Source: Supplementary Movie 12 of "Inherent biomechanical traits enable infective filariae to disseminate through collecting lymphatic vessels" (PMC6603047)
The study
The authors image infective third-stage (L3) larvae of the rodent filaria Litomosoides sigmodontis, dissected from mite vectors, in mouse skin and in vitro, and ask what influences their migration inside a host.

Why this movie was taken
To test in vitro whether fluid currents affect larval movement, larvae were placed in a microfluidic maze, a hexagonal network of 50 × 50 µm channels meeting at 60° angles, filled with culture medium. They were pipetted in through a Central Station (presumably the round area near the middle) and given about 10 min to spread before recording. This is the static condition, with no flow applied; a companion movie shows applied flow. Single greyscale panel; no fluorescent marker is stated for this assay. Recordings lasted 30 min; the printed clock runs from 1:49:38 to 2:19:38 (read as h:min:s), and distinct images appear to be about 4 s apart. Scale bar labelled 500 (presumably µm). Which static run this is, and so the number of larvae, is unsure.

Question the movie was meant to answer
How do larvae move through the channels when no flow is applied, and is there any preferred direction?

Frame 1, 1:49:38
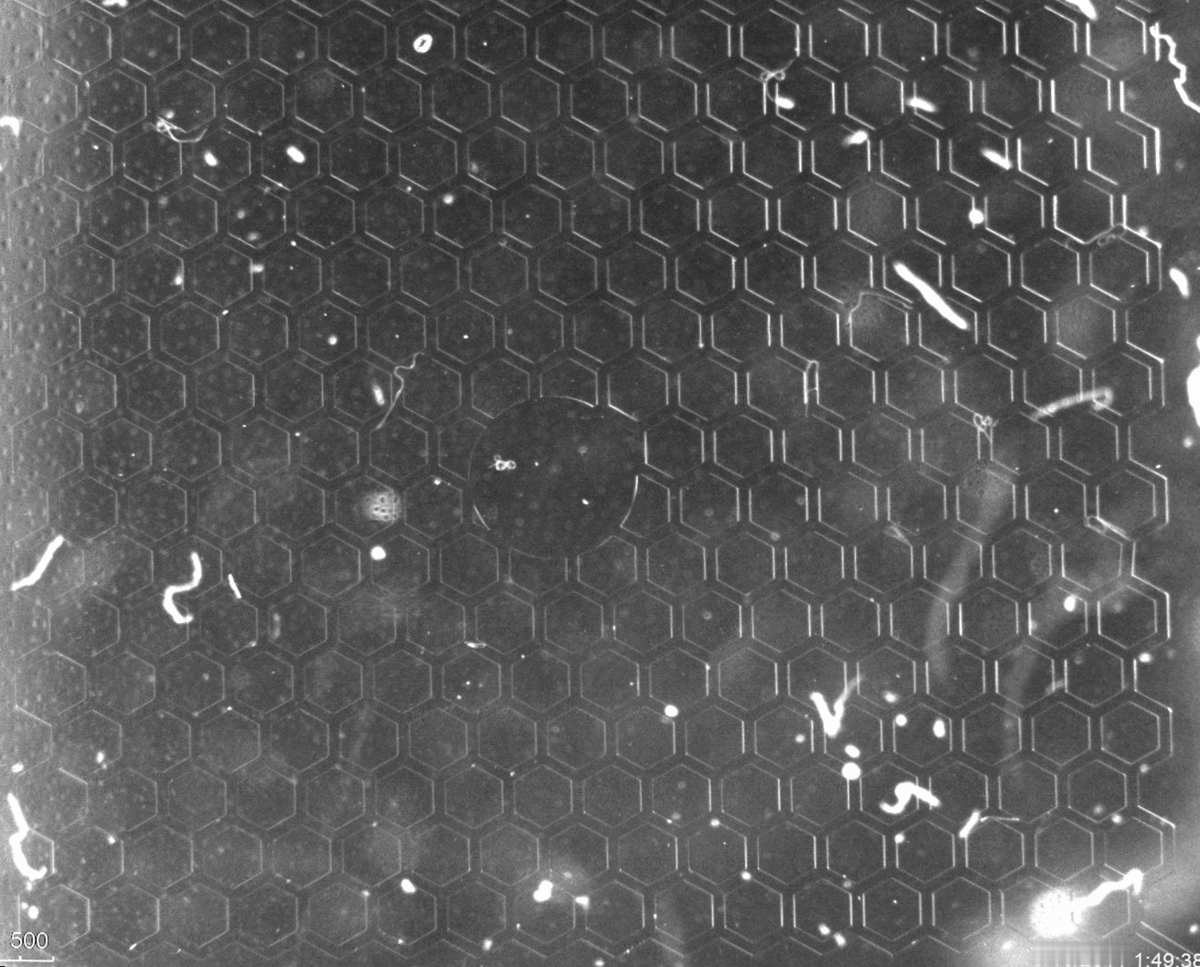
The worms here are infective filarial larvae (L3), the stage a mite delivers into skin and which must reach lymphatic vessels to establish infection. Like other nematodes, an L3 has only longitudinal body-wall muscle, working against a pressurised body cavity and a flexible cuticle. Alternating dorsal and ventral contractions send bends along the body, and these become travel only when the body pushes on something. In the maze the channel walls offer that purchase, a crude stand-in for tissue gaps or vessel walls, and each junction forces a choice of direction. With no flow applied, the run tests what the larvae do by themselves, as a baseline for asking whether currents steer them.

The larvae have already dispersed: slender threads, probably L3s, lie in channels far from the Central Station, while a small coil remains inside it. The more extended ones span up to about two hexagons, only some 0.4 mm if the clipped scale bar is read correctly, against 750–800 µm reported for this species' L3 (PMC5438187), so the scale is uncertain. Their thinness still fits; the thick bright rods and broad hazy bands are too wide and are probably debris or out-of-focus material. Several larvae are looped or folded at junctions, others more extended, suggesting flexible bodies with room to bend. One frame cannot show which are moving, and their present spread may partly reflect loading rather than directional preference.

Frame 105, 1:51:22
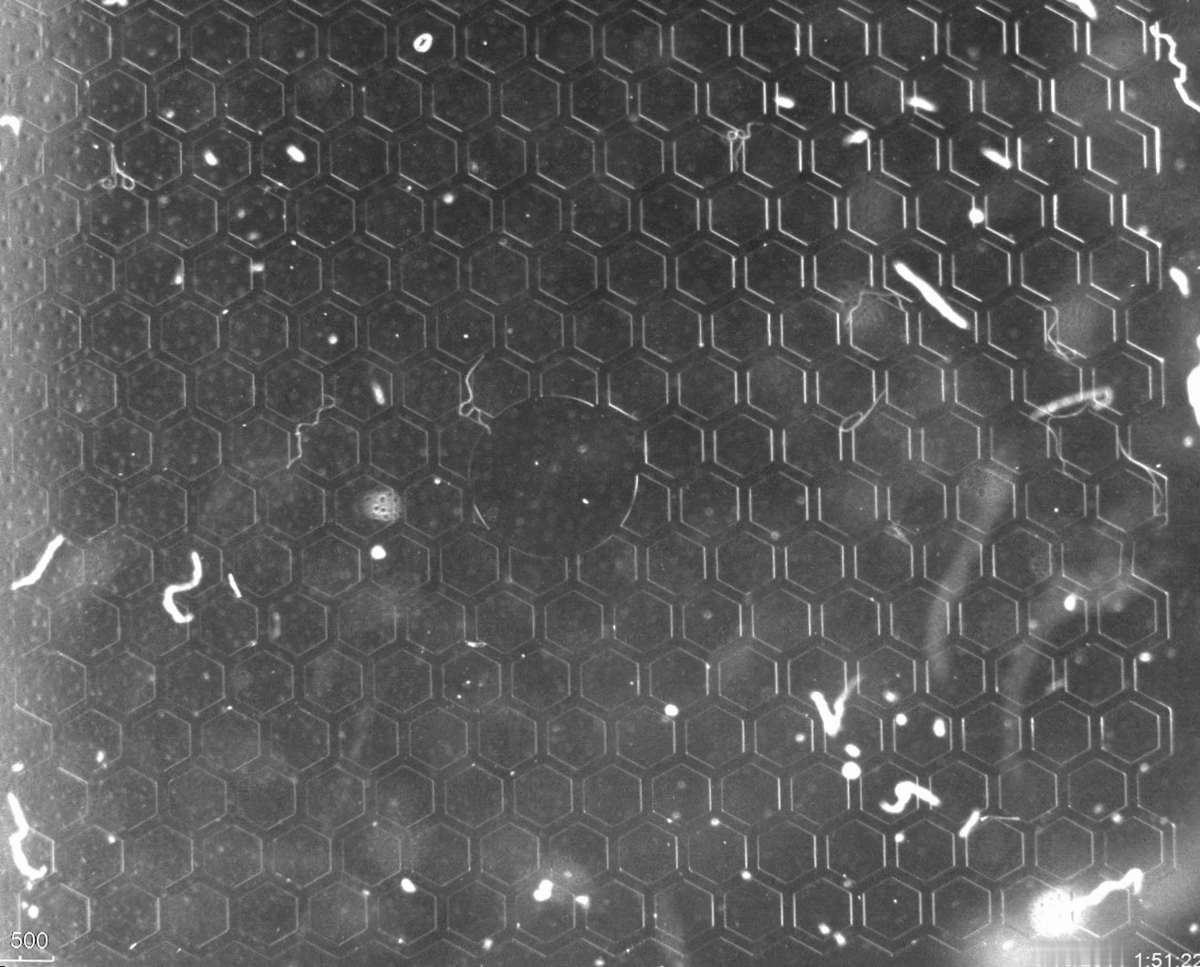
The larvae are travelling under their own power: within 104 s nearly every thread has changed shape or channel, while specks and thick rods stay put, so medium flow is not carrying them and the rods are probably debris. Each larva alternates between folding into loops and stretching along the channels, as expected if waves of longitudinal muscle contraction brace the body against the walls. The looped thread just right of the Station is one of these crawlers: with one end still folded, it works round most of a hexagon in about 50 s, then stops at the far corner.

The larva in the Central Station shows how much walls matter. It uncoils along the rim, pokes toward an exit, coils again inside, then leaves through a channel; open fluid probably gives its bends little to push on. The larva that began just outside the Station on the left appears to move away, then double back, and others shift only a few hexagons, on differing headings. This looks like local exploration with frequent turning, with no shared direction yet. The cause of the turns, whether spontaneous or triggered by wall contact at junctions, cannot be told here.

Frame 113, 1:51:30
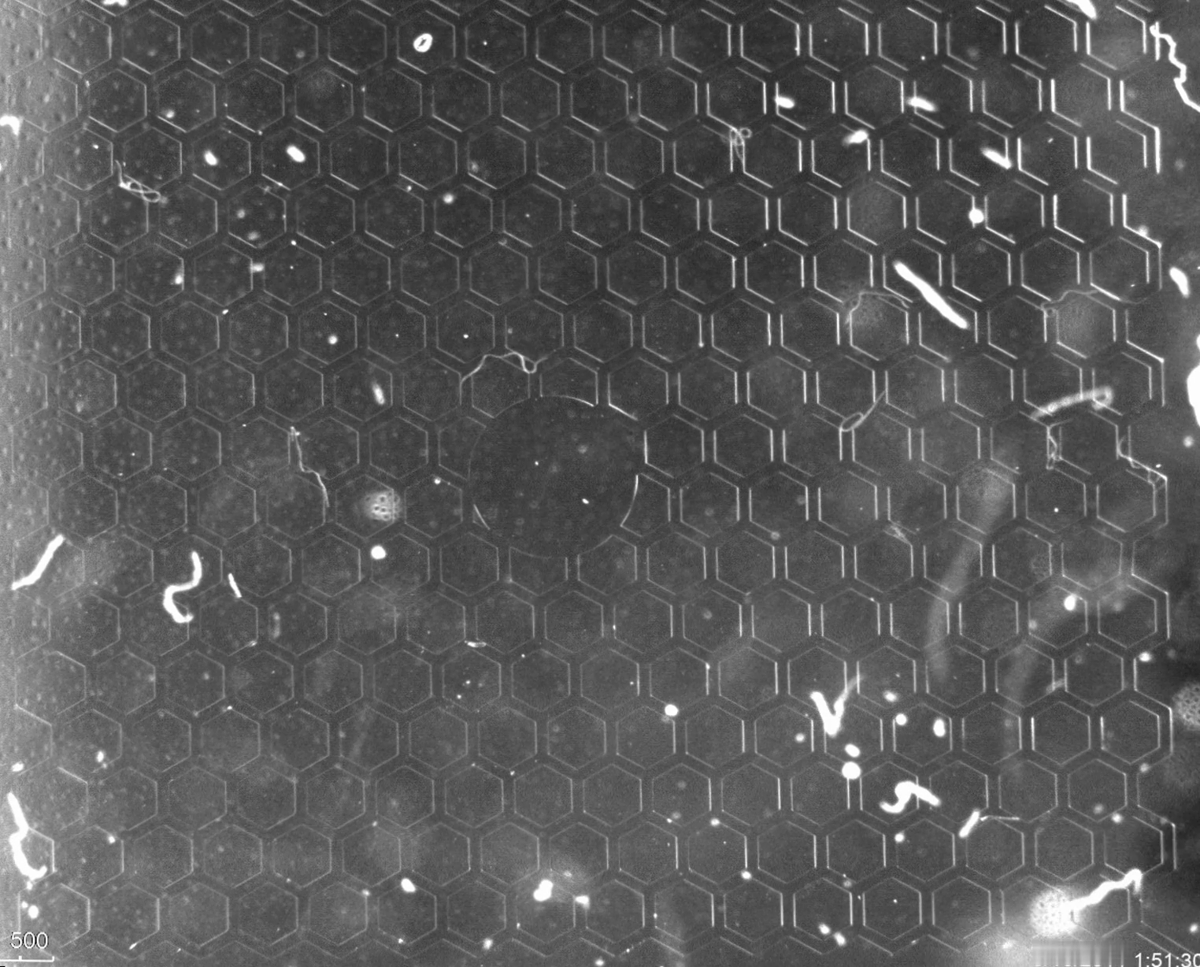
The larvae advance by alternating bunching and stretching, and the cycle takes only seconds. The larva at the upper left opens from loops into a line along a channel, then loops again about one channel length on, all within 8 s. The larva left of the Central Station crumples into a tight zigzag, then extends down the far side of its hexagon. Probably the folds brace the body against the walls, and straightening then pushes the leading end into the next channel.

The larva beside the Station's rim draws its looped part out of the corner and threads around the hexagon above, so it is skirting the Station rather than re-entering it. Toward the right margin, one larva unfolds across the top of a hexagon while two others bunch up.

Activity is uneven: one larva near the top mostly rearranges its loops at a junction, and a loop right of the Station barely changes. These mixed headings and phases, beside stationary specks in the maze, fit self-generated, uncoordinated movement, though 8 s is too short to judge directional preference.

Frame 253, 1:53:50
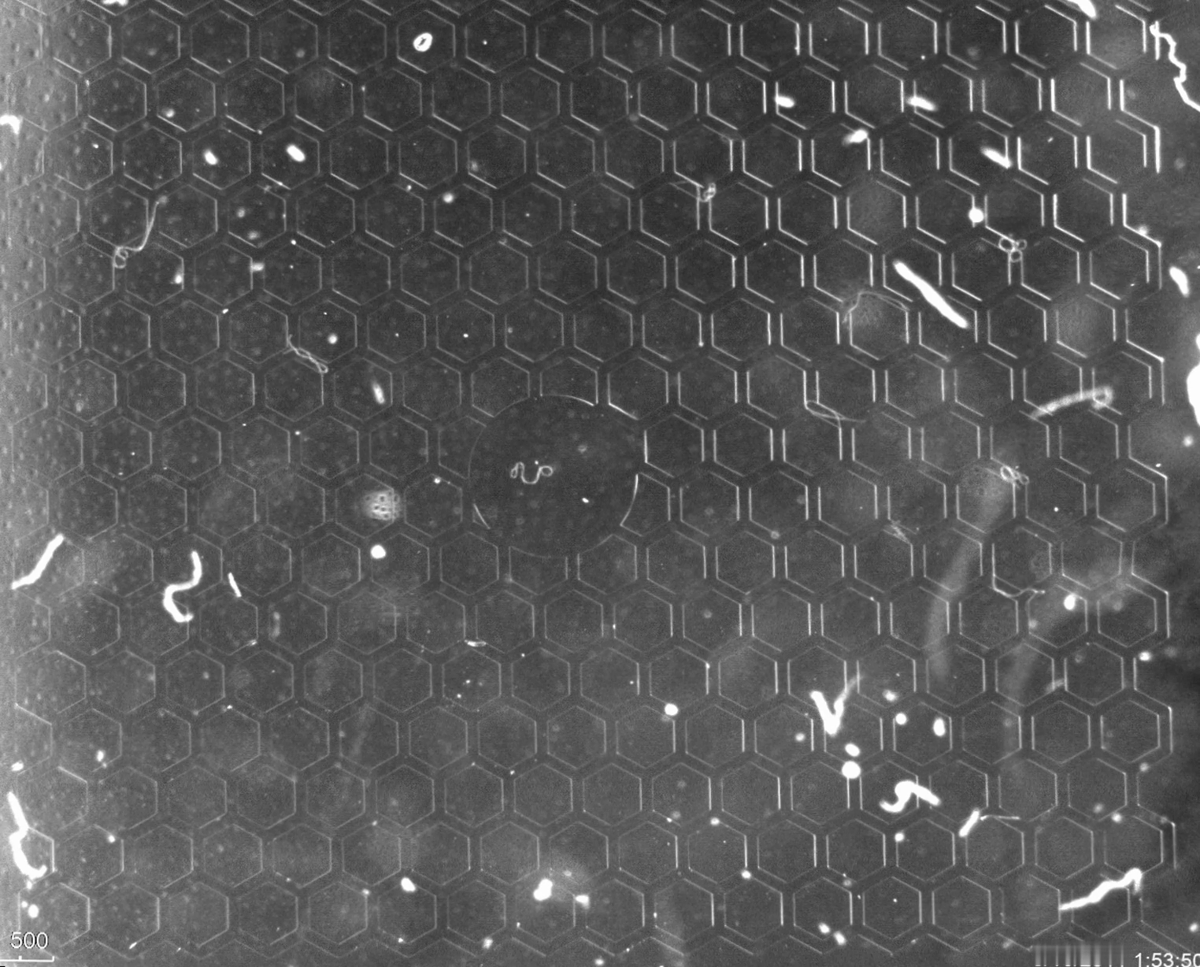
Over 140 s the larvae keep moving but gain little ground, so much of their effort goes into reversals and sideways turns. The larva left of the Central Station heads outward, doubles back toward the Station, then climbs away. The upper-left larva makes a short outward loop and ends about one hexagon from its start.

The larva above the Station doubles back to the rim and slips inside again by about 1:52:42. Once inside, it stretches, then curls into broad waves, again probably with little to push on. Its return shows that larvae do not simply disperse from the release point.

Toward the right margin, two larvae converge along one channel and touch or cross at a junction. They then separate, one above and one below, though I cannot say which is which. Contact may have turned them, but larvae elsewhere also reverse alone.

The looped larva right of the Station, which had been crawling, swings into the channel at the left of its corner, settles by about 1:52:10 and then stays there, only its free tip still flicking, so an active larva can park. The thread above it holds its shape throughout. Headings remain mixed while maze specks stay put, which favours undirected local searching.

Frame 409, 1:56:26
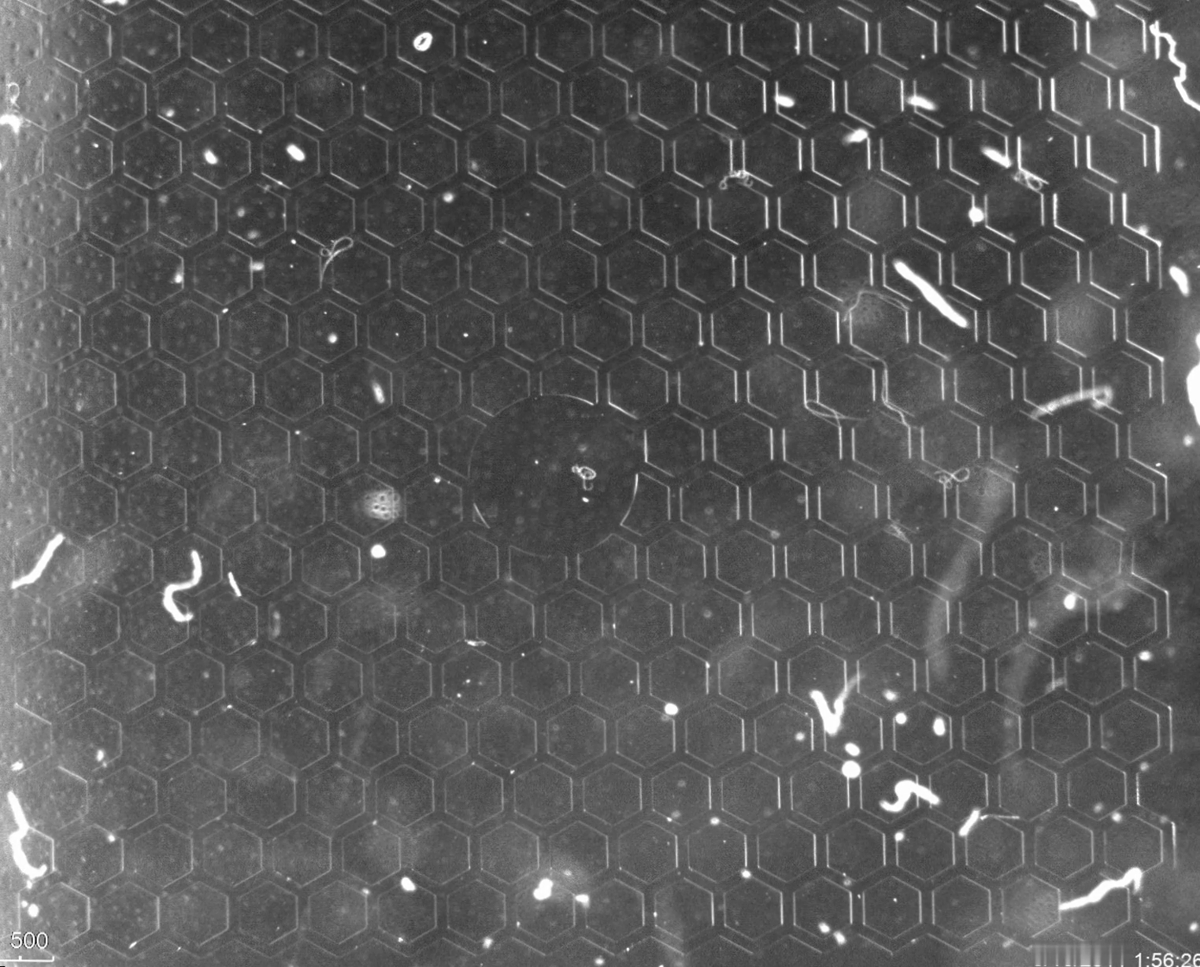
The larvae keep searching individually, and progress depends on how long each holds a heading. The upper-left larva is the most persistent: it pulls out of its loop, climbs, then turns outward to the maze's left margin, travelling several hexagons in 156 s. Its neighbour nearer the Station first stretches along a zigzag of channels, then refolds and ends only a hexagon or two from its start. The larva near the top shuttles back and forth around about one hexagon.

The Station larva stays in the open chamber, coiling, extending an arc to the rim, then coiling again. It is plainly active yet barely displaced, strengthening the view that bends need walls to give thrust.

Toward the right, the two larvae shift toward the Station, overlap again at a junction, and separate. Chance crossing or contact following could explain this.

The two threads right of the Station hold their places. The lower one crawled earlier and its free tip still flicks now and then, even with no neighbour touching it, so it is a live larva at rest. The upper one shows no movement yet and could be a resting larva, a dead one or a fibre. With one larva heading outward and two inward, a shared preference remains unsupported.

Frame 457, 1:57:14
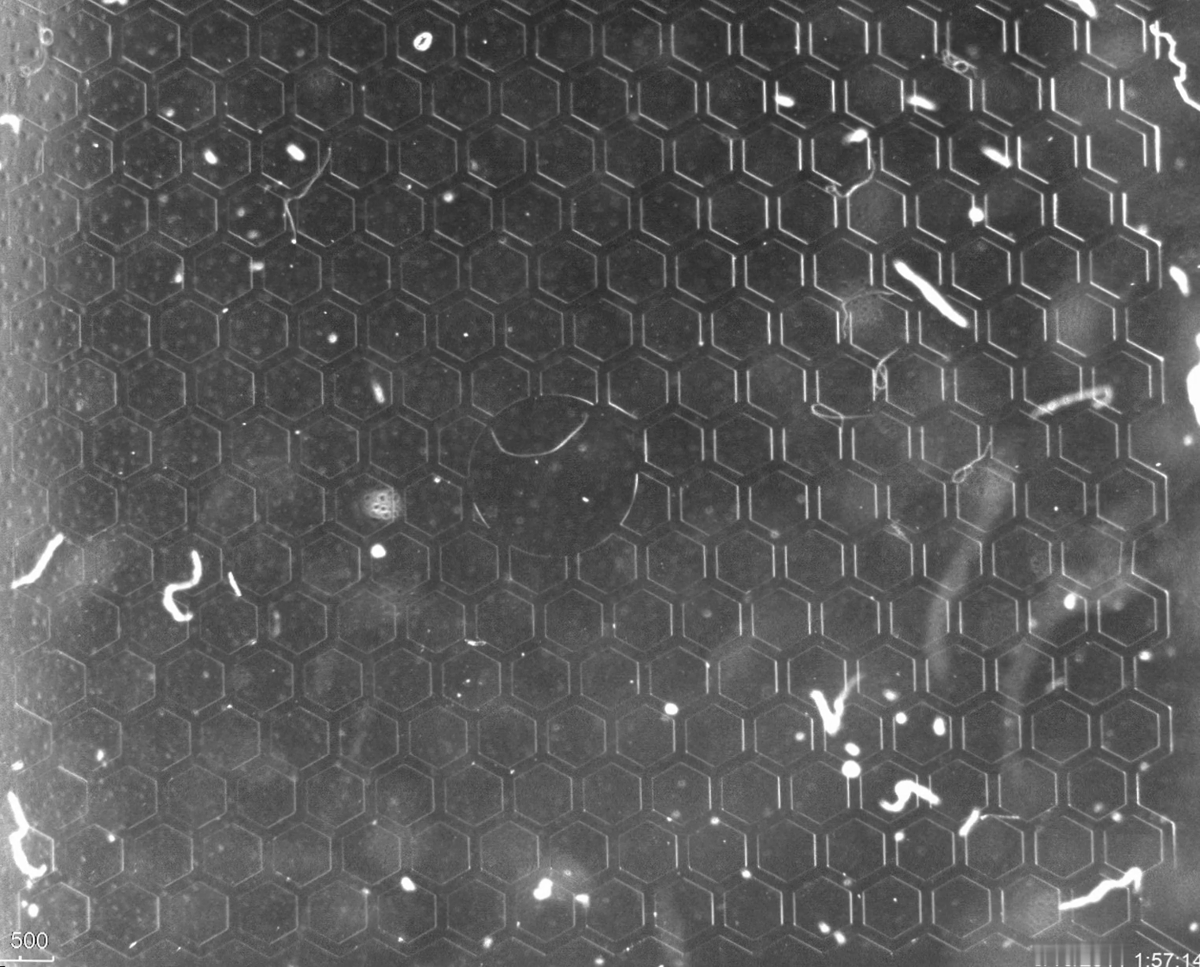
The larvae reverse readily without meeting each other, so turning probably belongs to their own search behaviour. Over 48 s the lower of the two larvae right of the Station turns in place, stretches inward, then swings back and finishes within about a hexagon of where it began, with no moving partner beside it. This weakens contact as a general cause of turning. The upper one climbs alongside the upper still thread, bunches there and retreats; that contact could have mattered.

Elsewhere, the larva near the top gains one or two hexagons away from the Station, and one near the upper right climbs about two. The larva at the left margin folds and stretches along this edge, gaining little. The Station larva coils and uncoils repeatedly, ending as a broad arc reaching the rim, yet still not leaving.

The upper still thread changes for the first time: its inner end folds down into the neighbouring channel just as the visitor bunches over it. That could be the thread's own muscle or simple dragging, so it does not yet show that this thread is alive. Headings remain unshared.

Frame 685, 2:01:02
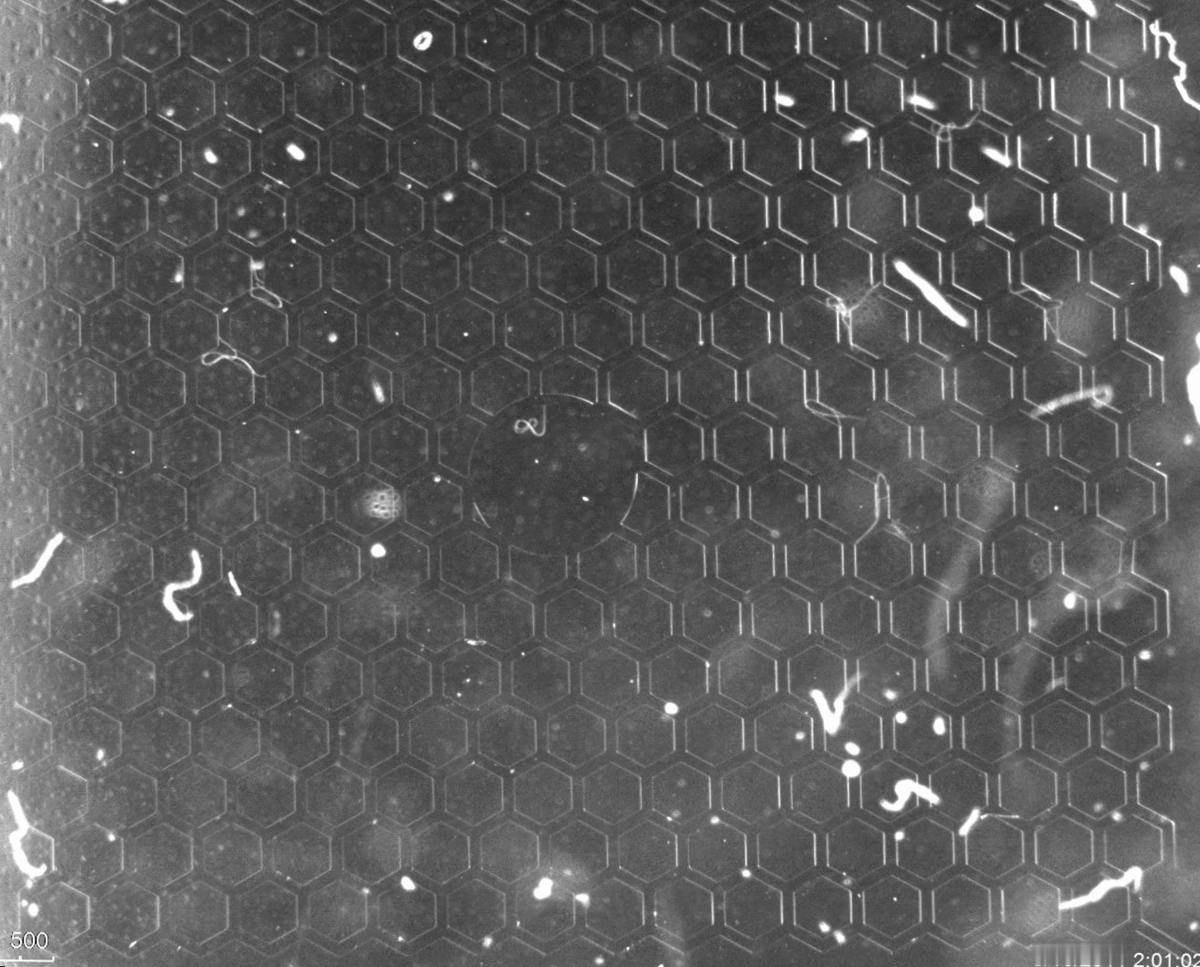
The larvae's long runs prove reversible: the left-margin larva, the strongest candidate for outward persistence, turns back. Over 228 s it descends near the edge, stays bunched around one junction for well over a minute, then stretches inward across several hexagons. Its upper-left neighbour also folds in place before descending one or two hexagons. This looks like runs broken by stationary folding, perhaps while the larva reorients.

The two right-hand larvae first move along the lower parked larva, then draw apart. One apparently heads outward and climbs, while the other circles locally. The larva near the top rounds a hexagon and ends bunched against the upper still thread; the upper-right larva moves inward, then back out. The Station larva again alternates between broad arcs and coils without leaving.

A visitor bunches over the lower parked larva for about a minute, jostling its loop, yet that larva neither crawls away nor changes channel, so touch alone does not restart it. Inward and outward travel coexist, still giving no common direction.

